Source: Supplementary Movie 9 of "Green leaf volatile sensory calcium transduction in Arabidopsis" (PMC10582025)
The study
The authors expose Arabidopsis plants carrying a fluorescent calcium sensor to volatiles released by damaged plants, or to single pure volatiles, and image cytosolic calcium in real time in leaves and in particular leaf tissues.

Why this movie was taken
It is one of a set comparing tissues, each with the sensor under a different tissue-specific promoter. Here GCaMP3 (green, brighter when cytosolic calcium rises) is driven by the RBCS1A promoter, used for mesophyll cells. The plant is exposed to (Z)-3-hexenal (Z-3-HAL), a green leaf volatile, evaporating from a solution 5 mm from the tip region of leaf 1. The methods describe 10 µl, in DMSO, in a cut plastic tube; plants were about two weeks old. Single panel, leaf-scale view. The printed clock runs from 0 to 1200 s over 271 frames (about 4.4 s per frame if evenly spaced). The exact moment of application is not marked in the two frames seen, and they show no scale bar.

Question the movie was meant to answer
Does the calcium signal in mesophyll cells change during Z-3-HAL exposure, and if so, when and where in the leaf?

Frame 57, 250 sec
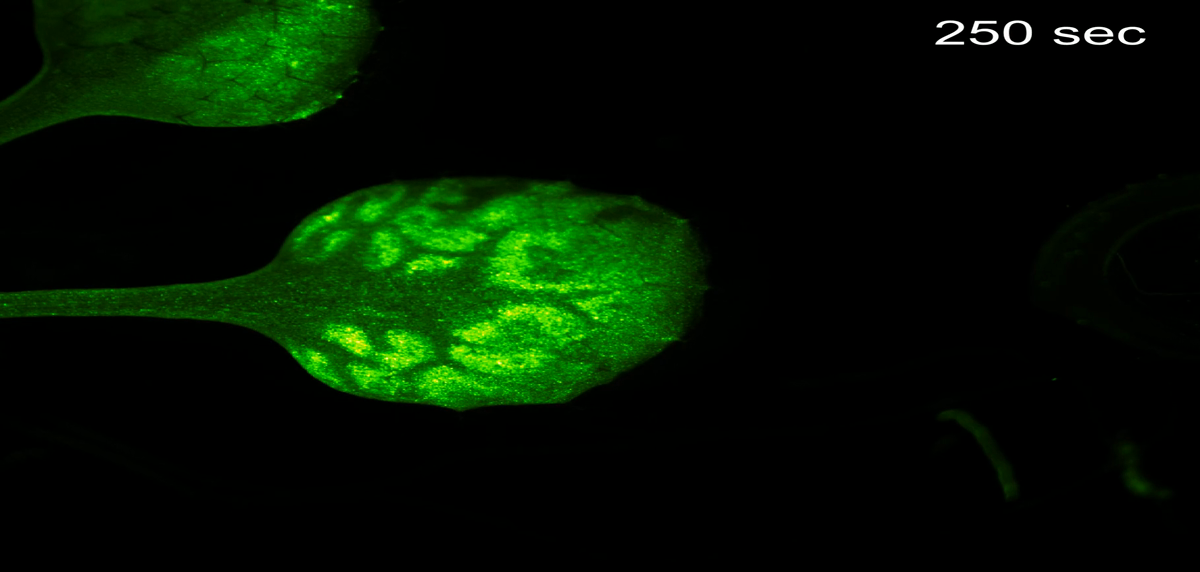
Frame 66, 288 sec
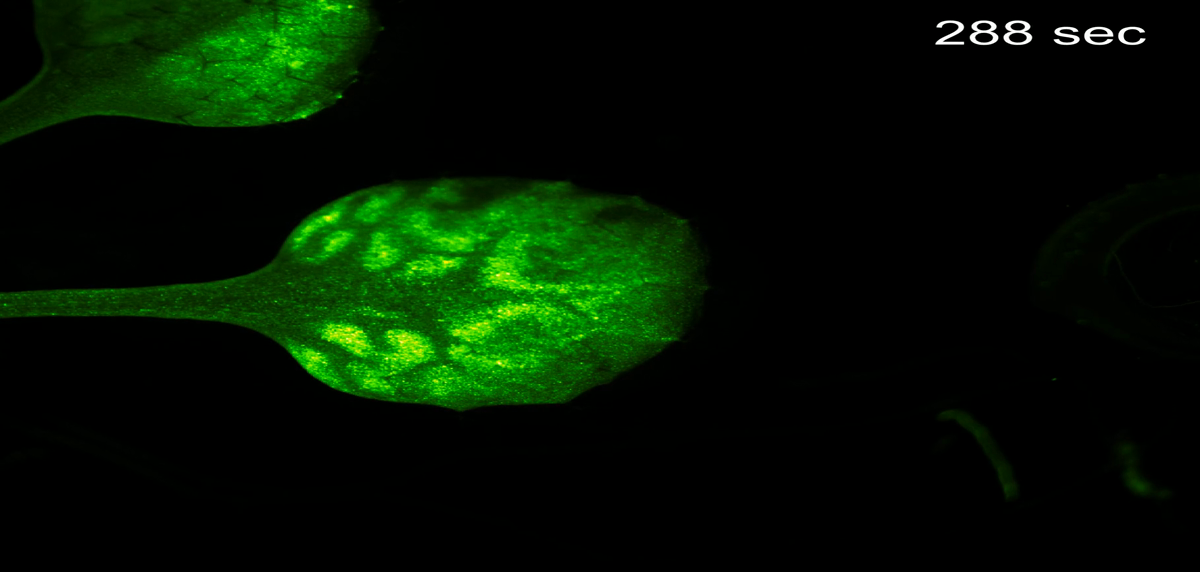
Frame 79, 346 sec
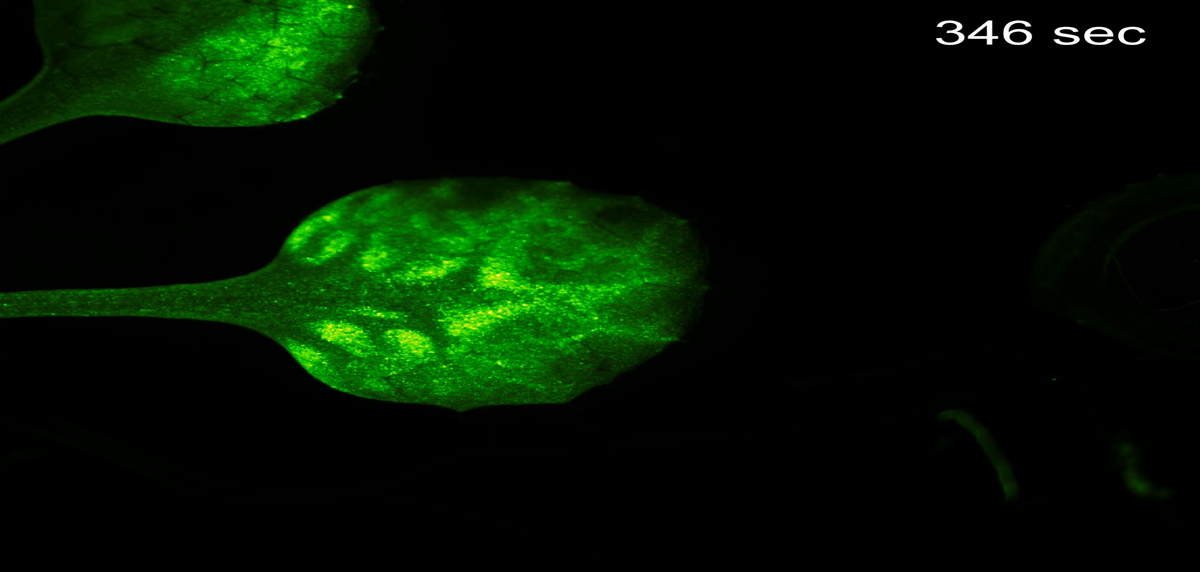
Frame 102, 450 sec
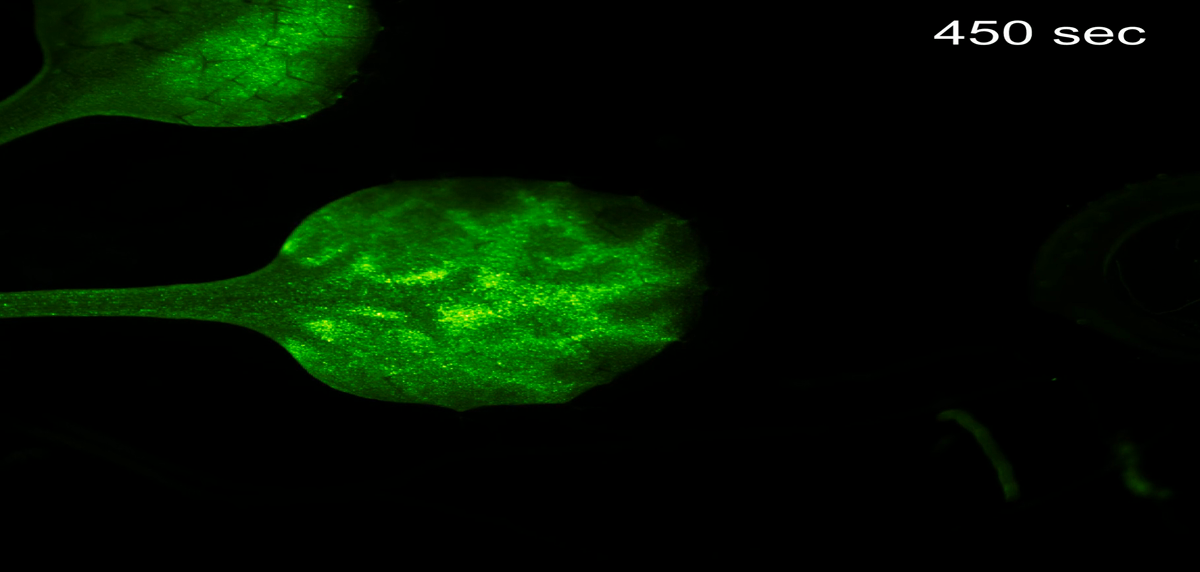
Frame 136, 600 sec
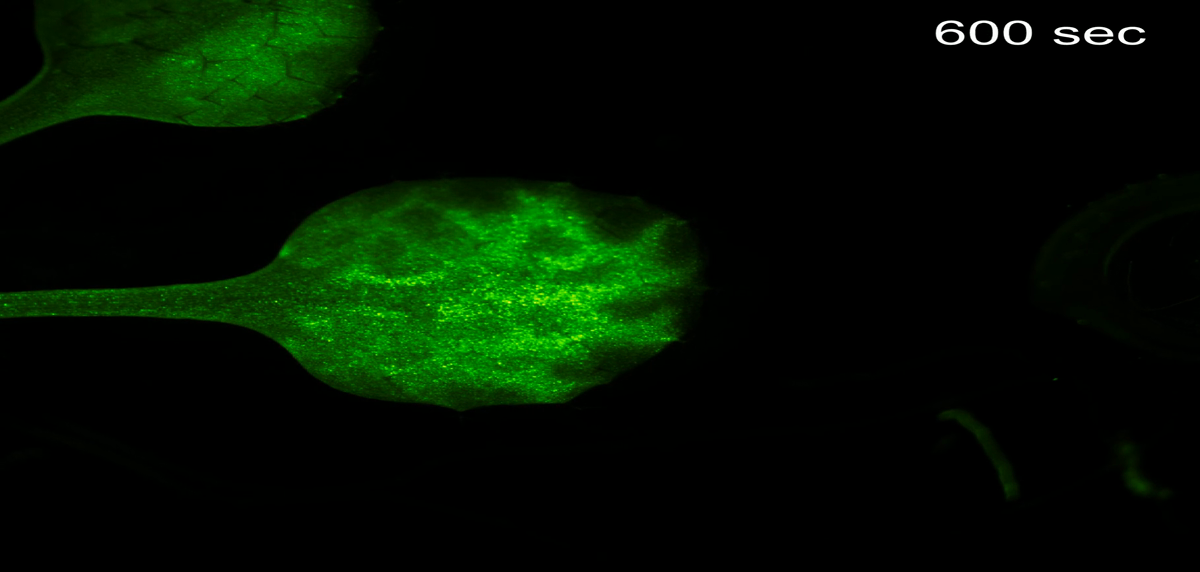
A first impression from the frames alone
Sharp dark wedges form among bright streaks in the most exposed tissue and persist. Seen: tissue that had brightened uniformly splits into dim wedges and brighter streaks. The first dim spot is at the tip-side margin by about 250-290 s; wedges are clear by 450 s and keep scalloped, sharp edges to 1200 s. The notes find them still above rest. Inference: the streaks may follow veins and the wedges the lamina between them, so commitment to recovery or injury may be decided per vein-bounded sector rather than by distance from the source. Established: strong (Z)-3-hexenal vapour can damage Arabidopsis leaves (PMC3340338).

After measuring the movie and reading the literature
Dim wedges form at a hexenal-exposed leaf tip
In one leaf exposed to a green leaf volatile, about half of the brightest tip tissue dimmed within minutes to dark wedges that mostly stayed, while nearby strips beside some veins stayed bright, a pattern that was not reproduced in the other leaves examined.

The tests that the bold claim needs went against it. If each vein-bounded sector decided its own fate, sectors should differ more than randomly shifted ones once smooth position is removed; they do not at any of 5 frames. If vein-side tissue generally outlasted the lamina, other leaves should show it; the reversal of vein contrast appears in 1 of 4 leaves tested. Movie 5 does not reverse, Movie 7 runs in the opposite order, and the second mesophyll leaf in the same recording recovers evenly without it.

The dim wedges themselves are real in the one leaf that shows them. Tip mesophyll rose about sixfold by 200 s, then about half of it dropped below 0.55 of its own peak: none at frame 57, 40% at 79, 53% at 102, 44% at 271. Outlines at 450 s and near the end overlap with Jaccard 0.73. A wedge and adjacent streak shared a peak near 6.0 but stood at 2.6 and 5.0 times rest at 450 s; their contrast shrank later. Drift, duplicate frames and saturation do not explain this. Main wedges plateau above rest, but the tip cap nearly returns to it and the outermost edge falls below it. One marginal spot dims and brightens again.

In this leaf the inferred veins are dark at 174 s and bright at 290-450 s, correlation going from -0.69 to +0.39, and the link is gone by 900 s. The vein map is inferred from the response, not anatomy. Distance from the margin predicts late brightness better than veins, though margin is confounded with thickness and resting brightness. Axial distance to the source matters little within the tip, so the reader was right on that narrower point.

The likeliest account is an ordinary, uneven decline of a calcium transient. The source paper plots falling mesophyll signals in Fig. 7g within 300 s and a falling tip mean in Fig. 6e, and shows these same dark scallops unremarked in Fig. 6b. Injury is not excluded: strong hexenal vapour harms Arabidopsis leaves, and the authors reported reduced viability in a closed cuvette. Recovery, injury and sensor loss cannot be separated without a viability stain or calcium-insensitive reference.

Vein-related calcium spread is known for other stimuli (PMC9586480). What remains is a description of wedge timing and shape in one leaf. The three non-mesophyll lines lack such a fall, but were mostly still rising, so that is weak evidence.

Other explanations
1. Injury or sensor loss in the exposed lamina (about 25%, may coexist). For: high Z-3-hexenal vapour lowers Fv/Fm (PMC3340338); 3.0 M affected viability in a closed cuvette; the outermost edge falls below F0. Against: main wedges plateau at about 2.3-2.9x F0 and one marginal spot rises again. No viability stain exists.
2. Margin geometry, thickness or local dose (about 40% as a major contributor). For: margin r about 0.6; smooth position explains 52-65% of late variance. Against: a streak and wedge side by side differ about twofold at frame 102.
3. Vein-bounded commitment (about 7%). For: W1 visibly lies between two vein arms. Against: null sector test; no repeat.
4. Vein-side signal from other cells or depth, such as bundle sheath (about 15%); not testable here.
5. Motion, focus or bleaching (under 5%). Against: stable silhouette and adjacent tissue holding its signal.

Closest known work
PMC10582025 (source, opened): same recording; decline plotted as a tip mean and wedges visible in Fig. 6b. Left as new: only the shape, timing and persistence of the wedges in one leaf.
PMC3340338 (opened at keyword passages): strong Z-3-hexenal vapour lowers Fv/Fm and later damages leaves; no calcium imaging, no vein pattern in the passages read.
PMC9586480 (opened at keyword passages): distal calcium waves leave veins for surrounding tissue after wounding, glutamate or salt; vein-related spread is known, but the stimulus and order differ from this leaf.
PMC12411437 (abstract only): vascular wound calcium signals, no volatile.

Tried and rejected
Sector variance test: null at all 5 frames. Raw distance-to-vein test: not beyond shifted maps (tip end/peak p 0.12; 0-8 px and 8-12 px bins had similar end/base). The vein result needs large gradients removed.
Movie 5: log F/F0 never reverses. The late/frame-45 ratio there does favour veins (r 0.21-0.30, p at most 0.034 from frame 78), but its vein map includes leaf-edge ridges, visible in the picture, so it may reflect the margin; no longer used as a repeat.
Movie 7 (independent resting vein map): +0.35 at frame 90 to -0.60 at 450, opposite in order; these carry a shared-F0 bias. Late/frame-300 ratio is null (r -0.13 to +0.05).
Neighbouring mesophyll leaf (resting map): no reversal; F/F0 r +0.11 (frame 40), about 0 at 57-136, +0.17 at 268; F/peak null.
Second rise is only modestly larger outside wedges (0.27 vs 0.12 log2). Baseline at frames 11-18 dropped. One Movie 5 trace missed the dark tongue and is unused.

